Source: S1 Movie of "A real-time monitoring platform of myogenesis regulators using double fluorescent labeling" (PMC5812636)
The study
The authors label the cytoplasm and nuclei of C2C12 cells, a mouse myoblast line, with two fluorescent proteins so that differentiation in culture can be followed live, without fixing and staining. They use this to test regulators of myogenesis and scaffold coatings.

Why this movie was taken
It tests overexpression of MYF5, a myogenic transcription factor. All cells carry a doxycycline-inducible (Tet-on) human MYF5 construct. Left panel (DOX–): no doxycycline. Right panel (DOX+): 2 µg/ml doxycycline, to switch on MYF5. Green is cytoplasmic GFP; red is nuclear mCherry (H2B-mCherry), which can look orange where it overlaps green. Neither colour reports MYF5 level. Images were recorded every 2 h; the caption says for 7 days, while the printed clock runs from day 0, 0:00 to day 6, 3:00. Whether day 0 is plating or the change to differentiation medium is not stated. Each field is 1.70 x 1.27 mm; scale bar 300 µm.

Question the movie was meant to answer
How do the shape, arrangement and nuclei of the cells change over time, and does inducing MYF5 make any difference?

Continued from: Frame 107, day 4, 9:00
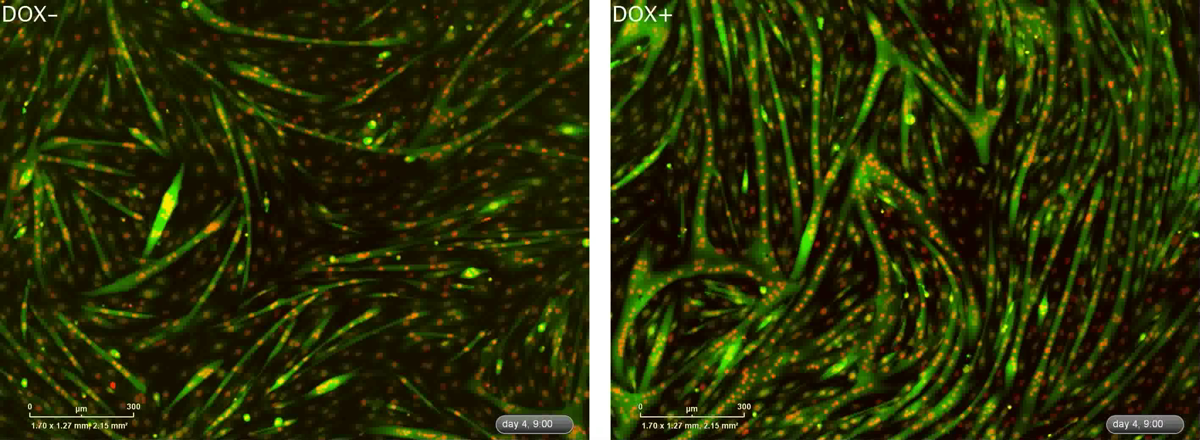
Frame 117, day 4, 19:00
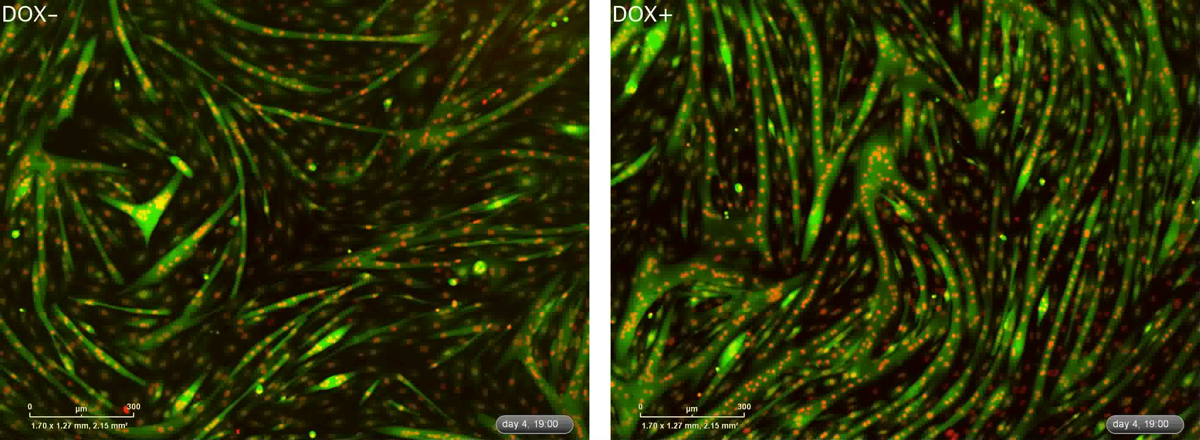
The DOX– culture now gives its clearest evidence of fusion and begins building branched syncytia. A dim, slender tube brings its tip to the side of the GFP-rich spindle by 13:00; by 15:00 the pair form a Y and the formerly dim arm is bright. GFP probably flowed through a newly opened fusion pore, as overlap alone should not brighten the arm's whole length. By 17:00 the junction is a broad, three-armed body whose nuclei have shifted toward it, and this persists at 19:00.

Nearby, radiating tubes merge at their shared base into a nucleus-rich, star-shaped hub, while a tube above withdraws its end, leaving a gap. Both fit fusion under actomyosin tension on weak anchorage.

In DOX+, the apex of the central arched tube widens and fills with nuclei. The vertical tube's flared base spreads into a dim sheet, so I am less sure its junction with the long arm is stable. DOX+ remains more fused, but branched networks no longer distinguish it.

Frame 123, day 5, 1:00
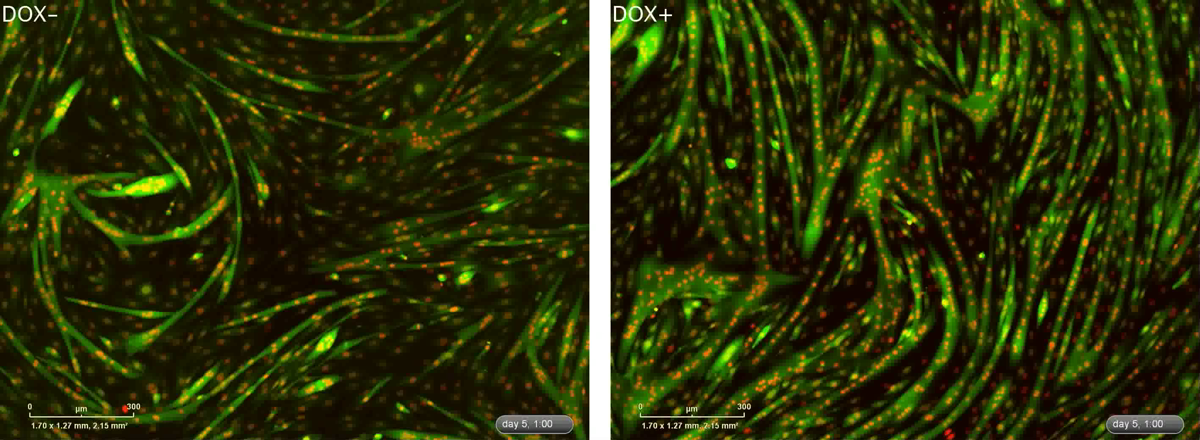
The DOX– myotubes keep fusing, but tension and weak anchorage decide which shapes last. A slender arm from the star-shaped hub meets the end of the curved tube below the GFP-rich body at 21:00. By 23:00 the two form one smooth U-shaped tube with nuclei in file. It persists at 1:00, pulled shallower with a small spur left at the old joint, so end-to-end fusion is likely.

Other contacts do not hold. The tube above the hub re-extends to reach it by 21:00, then recoils between 23:00 and 1:00 into a short, bright spindle joined to the hub by at most a dim strand. It was probably stuck to the hub rather than fused. The three-armed body draws in its lower arm after 21:00 and becomes a nucleus-packed spindle, so its branching was transient, though its cytoplasm stays shared.

In DOX+, the tight nuclear cluster beside the vertical tube's base loosens as the long arm spreads into a sheet, perhaps through further merging or loss of tension. The central arch keeps its broad, nucleus-filled apex, its width fluctuating without a clear trend. Most DOX+ tubes stay aligned and stable, perhaps because dense neighbours support them.

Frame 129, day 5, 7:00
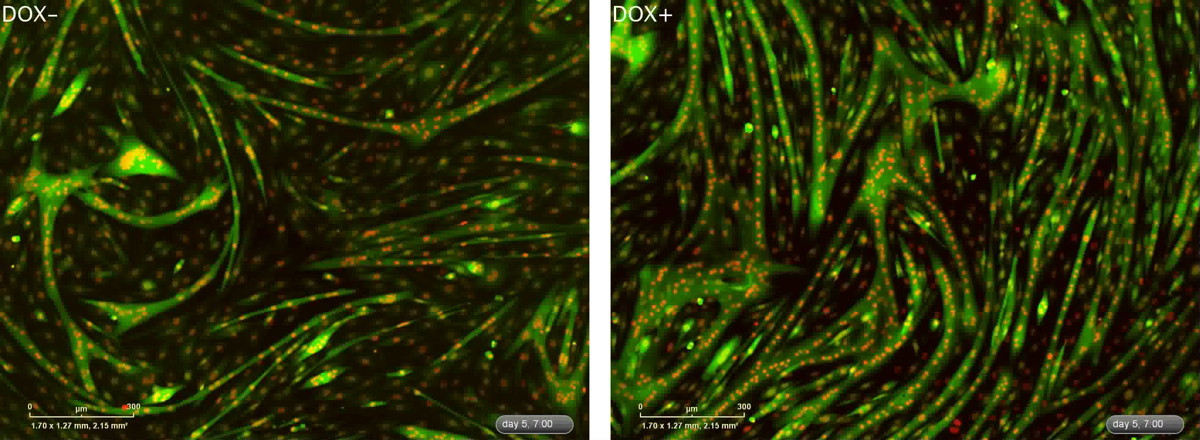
The DOX– culture is still fusing, and the newly joined cells are quickly remodelled by contraction. At 1:00 the tip of a dimmer tube touches the GFP-rich, nucleus-packed spindle. By 3:00 they form one angled body and the tube's joined end is bright, as GFP passing through a fusion pore would produce. The body then draws in its end beside the star-shaped hub, and by 7:00 it is a compact triangle with tightly clustered nuclei, probably because actomyosin tension overcame weak adhesion.

Lower down, a slender cell touching the side of a long tube merges with it, and by 7:00 its arm has shortened and nuclei gather at a broad fork. Parallel tubes below the hub become one smooth tube by 5:00. The U-shaped tube persists, but its spur separates as a dim strand, so it may have been a neighbouring cell.

In DOX+, the upper GFP-rich body gains a thick, smooth bridge to an adjacent tube, probably another fusion. The vertical tube stays continuous with the sheet, making that junction more convincing. Most other DOX+ tubes change little.

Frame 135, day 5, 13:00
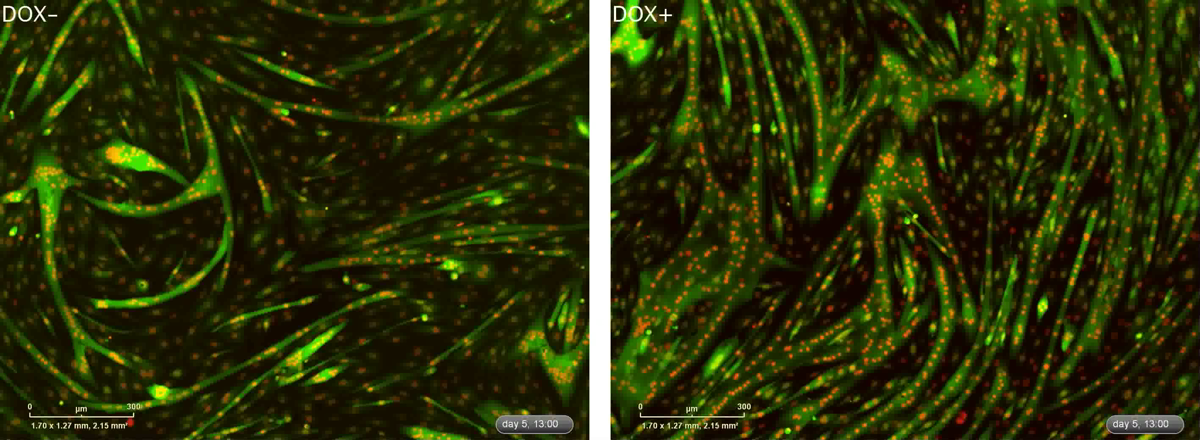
The DOX– culture joins another pair of myotubes, probably by tip-to-side fusion. The U-shaped tube's blunt, nucleus-rich end reaches the long tube beside it by 9:00; by 11:00 they form a smooth Y, and by 13:00 the long tube bends inward and its upper arm thickens, as shared tension and cytoplasmic flow would produce. The opposite end thins to a fine taper beside the star-shaped hub, so that connection is weakening or was never fully fused. The compact GFP-rich body re-extends until its tip meets the Y, but the brightness step remains, so this is contact without evident mixing. At the far edge of the field, a forked tube and its neighbours draw together at their bases, and by 13:00 they form a second, nucleus-packed, multi-armed body.

In DOX+, the upper bridge fills with nuclei while its GFP-rich end dims to match its neighbour. GFP begins to fade across the whole field, but this end loses far more than its surroundings, which strengthens the case for mixing there. The lower sheet spreads into adjoining tubes with dispersed nuclei, and broad bodies form at the central arch and among the upper tubes. Further merging probably outpaces reshaping, though flattening contributes, so my description of DOX+ as mostly stable no longer holds.

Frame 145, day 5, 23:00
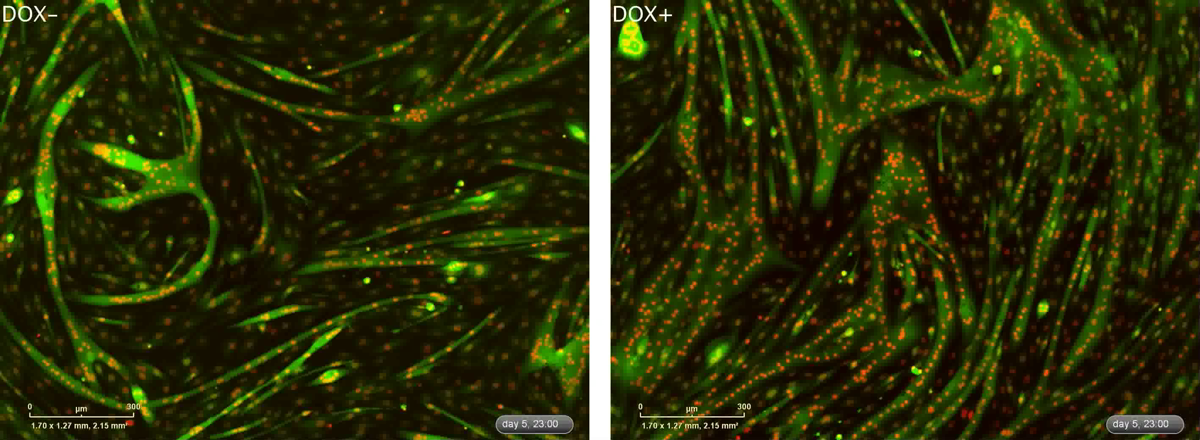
The DOX– culture is now joining several myotubes into one branched syncytium. A GFP-rich curved tube lies alongside the lower arm of the Y at 13:00; by 17:00 the arm's free tail is shrinking and nuclei crowd at the contact, and by 21:00 the two form one smooth arc with its nuclei spread into a file. Fusion followed by cytoskeletal straightening fits this better than overlap. The GFP-rich body also joins the Y: its sharp brightness step softens by 21:00 and nuclei spread through the broad junction, so the earlier contact has probably become a fusion.

The star-shaped hub stretches upward to meet the spindle that had recoiled, and by 21:00 both are one long curved tube, so sticking probably preceded fusion. The hub's former side arm now ends bluntly, so that link was lost or never fused.

In DOX+, upper tubes spread into a broad, nucleus-rich sheet linked by a smoother bridge to the neighbouring vertical tube, while an isolated, GFP-rich, multinucleated body rounds up, probably losing adhesion. GFP dims by roughly a sixth across DOX+, in tubes and separate cells alike, while nuclear mCherry holds, so the dimness of the sheets alone does not show that they have thinned. DOX+ remains more extensively fused.

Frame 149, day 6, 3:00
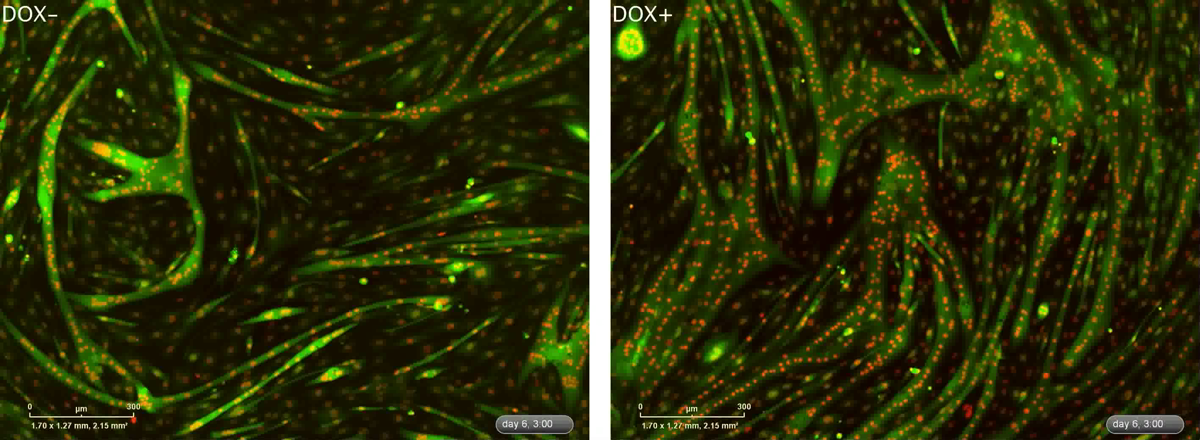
The DOX– syncytium is still under tension and may be gaining a new partner. Its arms straighten around the wide shared hub, while the upper tip draws in and becomes a blunt, GFP-rich swelling, as weak anchorage would allow. The lower arc bends more sharply, its end thickens, and by 3:00 it meets the side of the long curved tube, a contact not yet convincing as fusion. One prong stays brighter than the hub. Free GFP should even out within a few hours, so the prong is probably thicker, or its connection restricted.

In DOX+, the large bridge and nucleus-rich sheets persist with little change, supporting established syncytia, while the isolated GFP-rich body finishes rounding up.

By the end, both cultures hold multinucleated myotubes and many mononucleated cells, but DOX+ fused earlier and more extensively. This supports MYF5 accelerating and increasing myogenesis, though a single pair of fields cannot exclude effects of starting density or doxycycline itself.

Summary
C2C12 myoblasts crowd, align, then probably leave the cell cycle, elongate and fuse, pooling GFP-labelled cytoplasm and mCherry-labelled nuclei. Both cultures begin almost entirely mononucleated. DOX+ starts with about 1.6 times as many nuclei, but DOX– nearly catches up by day 0, 19:00, and detectable nuclei then decline in both. DOX+ cells line up into streams from about day 1, 1:00, and from 5:00 many become long, GFP-rich spindles. Probable myotubes follow by 15:00, and fusion becomes convincing by day 2, 1:00. Nuclei first gather, then spread into files as the tubes lengthen, probably driven by microtubule motors. From about day 2, 21:00, DOX+ tubes probably also fuse with one another, and by days 5–6 broad sheets and bridges hold many dispersed nuclei.

DOX– cells follow the same path later. A few early myotubes appear by day 2, 9:00 and substantial ones by day 3, 15:00. Probable GFP transfer at day 4, 15:00 gives the clearest sign of fusion, and branched syncytia form between day 4, 17:00 and day 5, 21:00. Some tube ends recoil and re-extend throughout, so final shape depends on adhesion and tension as well as fusion. Many cells stay mononucleated in both cultures.

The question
The movie answers the descriptive part clearly and the causal part only partly. In both cultures short, separate cells become aligned spindles and then multinucleated tubes with clustered or filed nuclei. With induction the cells reach a given alignment about 20–30 h earlier, long GFP-rich cells lead by a day and a half or more, and more of the field takes part. Day 2, 15:00 shows the timing gap best, day 3, 15:00 the difference in extent, and day 6, 3:00 the larger DOX+ syncytia beside fewer DOX– ones. MYF5 therefore probably accelerates and increases fusion but is not needed in excess for it. The gap opens only after nuclear numbers have become similar, which weakens density as the whole explanation. Even so, one field per condition, the denser DOX+ start, no doxycycline-only control and no MYF5 readout leave the cause unproven.

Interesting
First, late DOX+ tubes merge into sheets and cross-bridges with scattered nuclei (days 5–6). Fusion may outpace cytoskeletal shaping, or tubes may be flattening or losing tension. GFP also fades across the whole DOX+ field on day 5, in unfused cells too, so dim sheets do not by themselves show thinning. I am fairly sure of the shapes, less of the cause. Membrane dyes with myosin and microtubule imaging, or adding a fusion inhibitor after tubes form, could separate these.

Second, tubes recoil and re-extend, as the DOX– GFP-rich tube does on day 4, shortening from about 350 to 250 µm by 7:00. This suggests that contraction overcomes weak anchorage, and I am moderately confident; other work reports C2C12 myotubes peeling off synthetic substrates after about a week [PMC4924097]. Blebbistatin or firmer adhesive coatings should reduce it; traction-force imaging could measure the load.

Third, many DOX+ cells remain mononucleated although all carry the construct. They could be reserve cells, weakly induced cells or cells lacking partners. Their persistence is clear, their identity unknown. Staining for MYF5, myogenin, Pax7 and EdU, then replating them in fresh medium, would test this.

